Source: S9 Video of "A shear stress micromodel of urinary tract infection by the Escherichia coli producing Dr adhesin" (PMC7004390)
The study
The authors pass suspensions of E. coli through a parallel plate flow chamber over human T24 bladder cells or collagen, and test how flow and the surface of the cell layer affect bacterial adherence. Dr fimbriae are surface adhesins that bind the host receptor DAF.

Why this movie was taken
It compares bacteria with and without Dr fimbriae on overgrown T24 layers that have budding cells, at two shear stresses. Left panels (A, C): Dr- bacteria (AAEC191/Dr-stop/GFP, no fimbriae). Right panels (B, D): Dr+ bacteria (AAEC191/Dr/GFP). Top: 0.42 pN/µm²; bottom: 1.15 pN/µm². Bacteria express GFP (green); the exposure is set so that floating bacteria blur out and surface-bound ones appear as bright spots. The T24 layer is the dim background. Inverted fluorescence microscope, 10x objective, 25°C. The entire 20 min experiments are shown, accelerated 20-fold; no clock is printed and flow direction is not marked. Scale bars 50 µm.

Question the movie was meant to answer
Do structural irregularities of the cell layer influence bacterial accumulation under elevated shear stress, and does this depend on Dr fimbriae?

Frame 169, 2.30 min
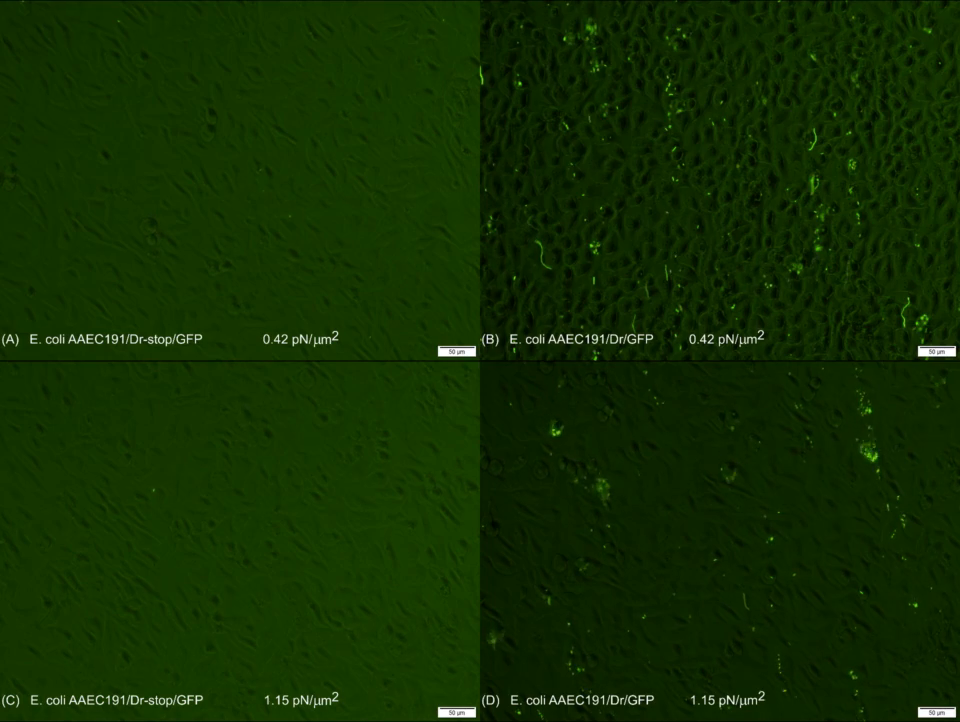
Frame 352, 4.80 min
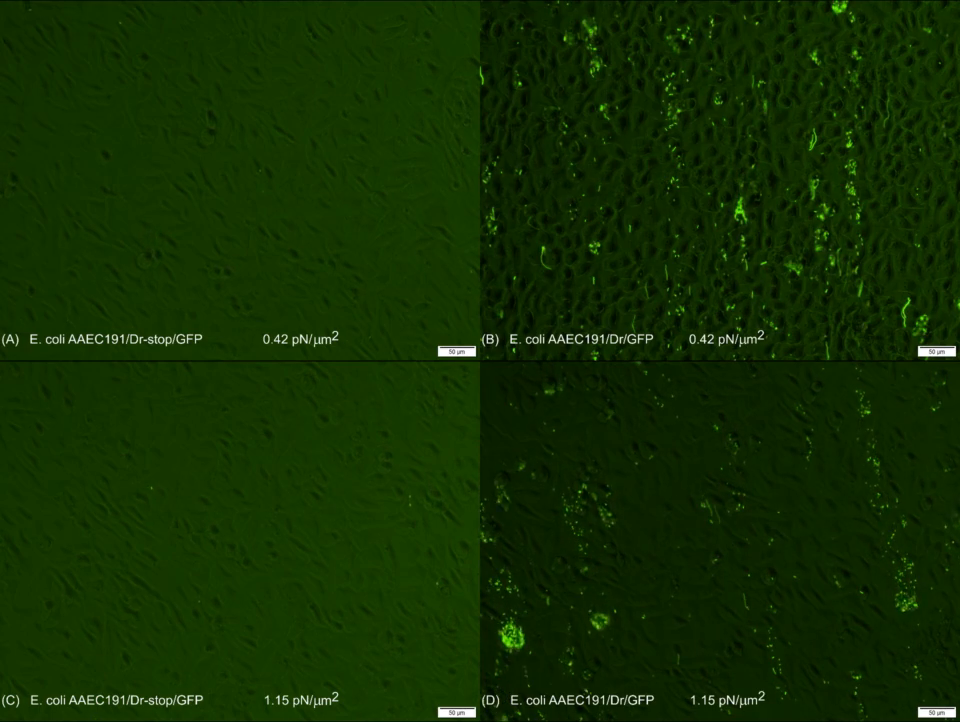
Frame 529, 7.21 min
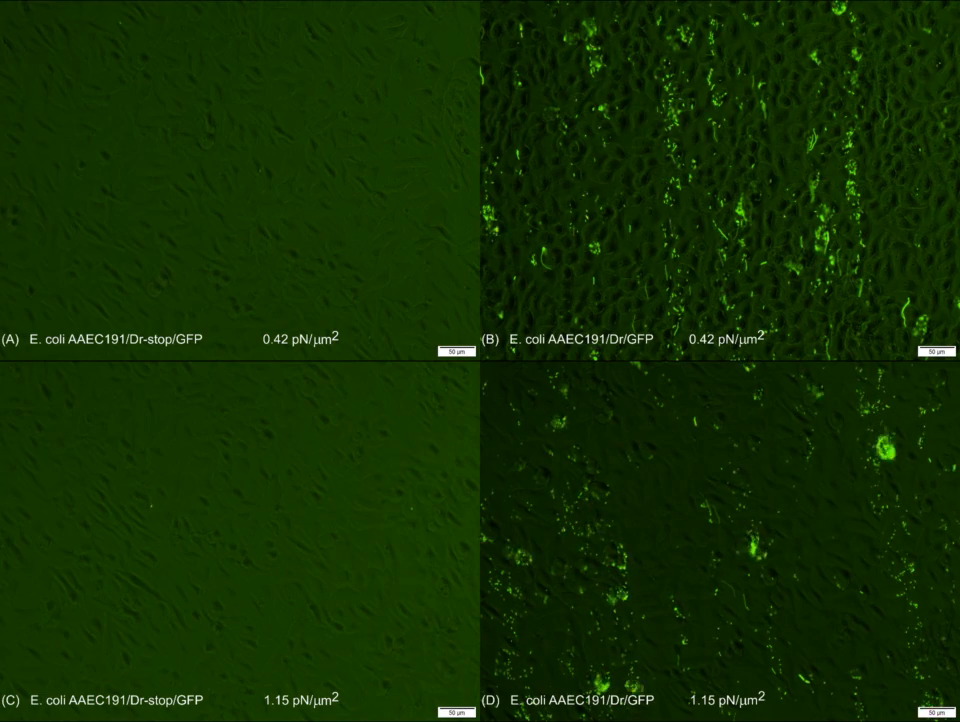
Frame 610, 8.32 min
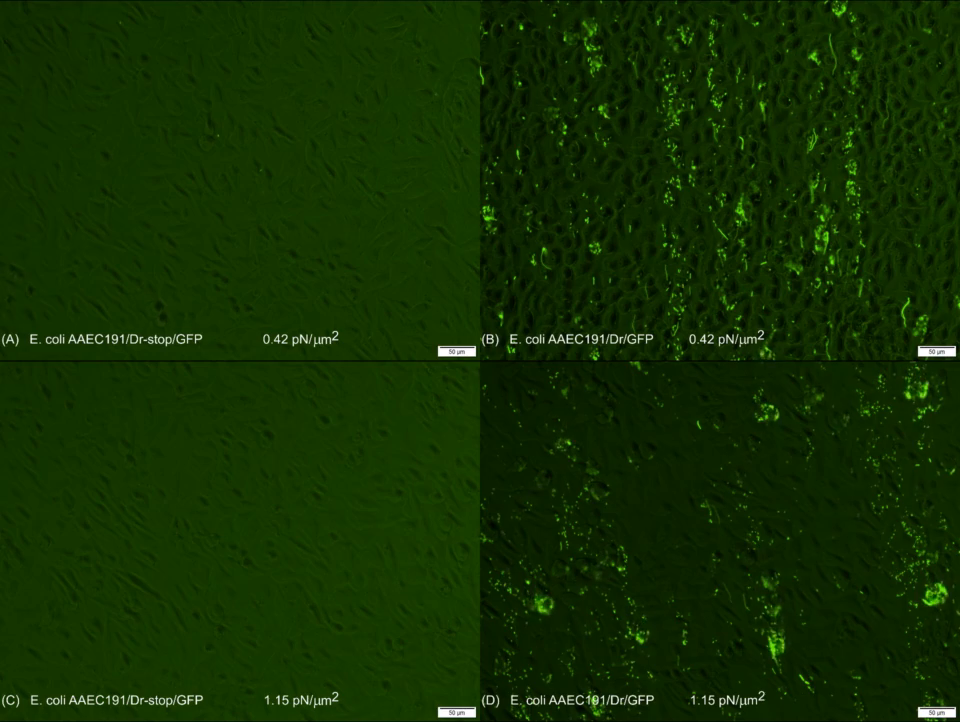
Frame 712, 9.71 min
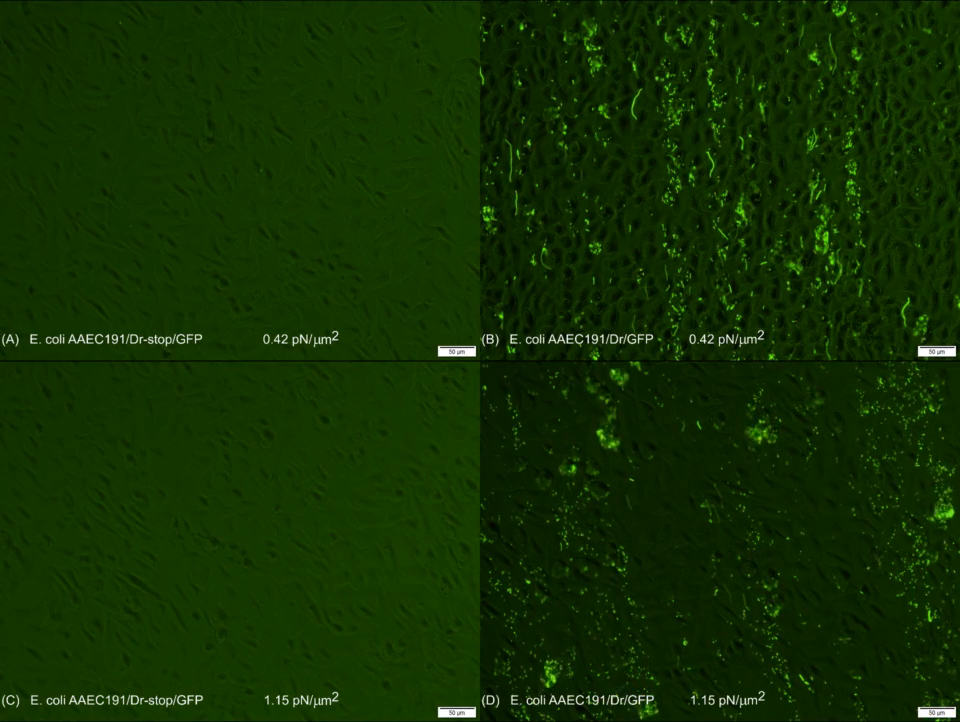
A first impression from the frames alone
Rolling bacteria-coated bodies, rather than capture from the fluid, may supply most of the lasting high-shear accumulation. Seen: dotted tracks appear where bright bodies have passed (1.7-4.6 min along one flank, 15.4-16.6 min in mid-field). They persist after the bodies leave, while some strips without an obvious passage stay sparse to 20 min. The gain in bound bacteria slows during the carrier lull near 14 min and resumes after the 15.3-16.9 min passage. Inference: a shed T24 cell brings many bacteria slowly into contact with the layer, bypassing the short contact time that limits single bacteria at 1.15 pN/µm². Exfoliation, usually thought of as clearance, would then spread bacteria. Single-cell capture has not been excluded or counted.

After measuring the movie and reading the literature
Rolling shed cells sow bacteria under flow
In this one movie, all 22 loose bladder cells or clumps that could be followed rolling over the cell layer in fast flow left extra bacteria stuck along their paths, matching roughly half to three quarters of the build-up, as the source paper already reports.

No movie removes rolling cells from an otherwise identical flow, so the causal test is missing. What follows rests on place, timing and comparison.

The first reader proposed that, at high shear, bacteria-coated loose host cells supply most of the lasting bound bacteria. The pixels support this for the one Dr+ field filmed at 1.15 pN/µm², and it is the source paper's own headline result.

Coated bodies creep down the field at a median of 1.5 µm/s and leave dotted trails. Bound bacteria rose along 22 of 22 long tracks, by 516 spots in total. On the same paths mirrored onto unswept ground 13 of 22 rose, and the mean rise was about nine times smaller. Density goes from about 4 to 7.3 spots per 1000 pixels across a passage and then holds for over three minutes. Passages match 673 of 1032 spots of net gain, 54-77% over five settings; time-shifted masks give about zero.

Two results narrow this. Scored spot by spot, only 43% of 1044 lasting spots appeared near a carrier in the main window (36-56% over all windows), though chance is 7%. In S3, coated cells stay in place at the same shear in the sampled frames, so rolling is not universal.

Place and time agree. Ground that bodies missed ended with 1.2-2.3 spots per 1000 pixels against 7.8 in swept ground. Deposition fell in the single lull at 14-15 min, recovered, and the count was flat after 17 min. At the same shear the ordinary layer in S1 ended at 36 spots against 1044, and the Dr- panel at 5. S11 shows one body crossing as spots rise from 68 to 190.

The mechanism is inferred. The coat, or fluid disturbed beside the body, could supply each bacterium; these images cannot separate them. Brightness along tracks shows no consistent loss. 'Bodies rather than capture from the fluid' is too sharp a contrast, because in the paper's model the bodies are refilled from the fluid.

The paper names rolling-shedding-refilling colonization, gives 65, 2093 and 20 bacteria for confluent Dr+, overgrown Dr+ and overgrown Dr- layers, draws the model, and argues that exfoliation may spread infection. Three searches found no closer independent report. What is left is per-passage bookkeeping and a weak hint that passages disturb bound bacteria (84% persist against 89-92% in three controls, one overlapping). Interest is low.

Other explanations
1. Direct capture of single bacteria independent of rolling cells, as main source: about 8%. For: 57% of 1044 arrivals lie outside the main carrier window, and they continue at 16-42/min in the last 3 min. Against: net count is flat in those minutes, so much of this is turnover or shifting of bound spots; unswept strips stay sparse; Fig 2A and S1 show little capture at this shear. The paper's Fig 5 shows bound bacteria creeping at 0.14-0.58; 1.15 is not shown.
2. Capture in the flow disturbed by the moving body, as the form the carrier effect takes: about 30% within the best explanation. For: zones behind stationary cells (Fig 6, S5 Fig). Against: no further growth after about 15 s.
3. Fixed favourable lanes shared by bodies and bacteria: about 5%. Against: the rise coincides with passage, and shifted masks give none.
4. Bodies counted as spots: about 2%. Against: stable density for over 3 min after departure.

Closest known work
PMC7004390 (source, opened): same observation, interpretation and movie, with 12 replicates and confluent and Dr- controls. In the parts I read it gives field totals, not per-passage attribution; only that bookkeeping is left as new. PMC10117878 (opened at passages): E. coli under flow on renal cells, where 'rolling' is of single bacteria, not host cells. PMC3965547 (listing only, not opened): induced bladder exfoliation in mice and intracellular reservoirs. The source cites erythrocytes rolling on a type 1-piliated E. coli biofilm as related (not opened).

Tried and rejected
Single-spot timing alone (36-56%, window-dependent, affected by flicker and shifting). Net unloading along paths: not seen. Drift and saturation: negligible. Carriers in the Dr- panel: 2 detections in 25 sampled frames against 144 in D, but the detector sees only fluorescent bodies, so uncoated cells are not counted. The S11 brightest-body position jumped to a label at frame 396, so only spot counts are used. The 22 tracks may include fragments of one body's path, and overlapping paths are not fully independent.

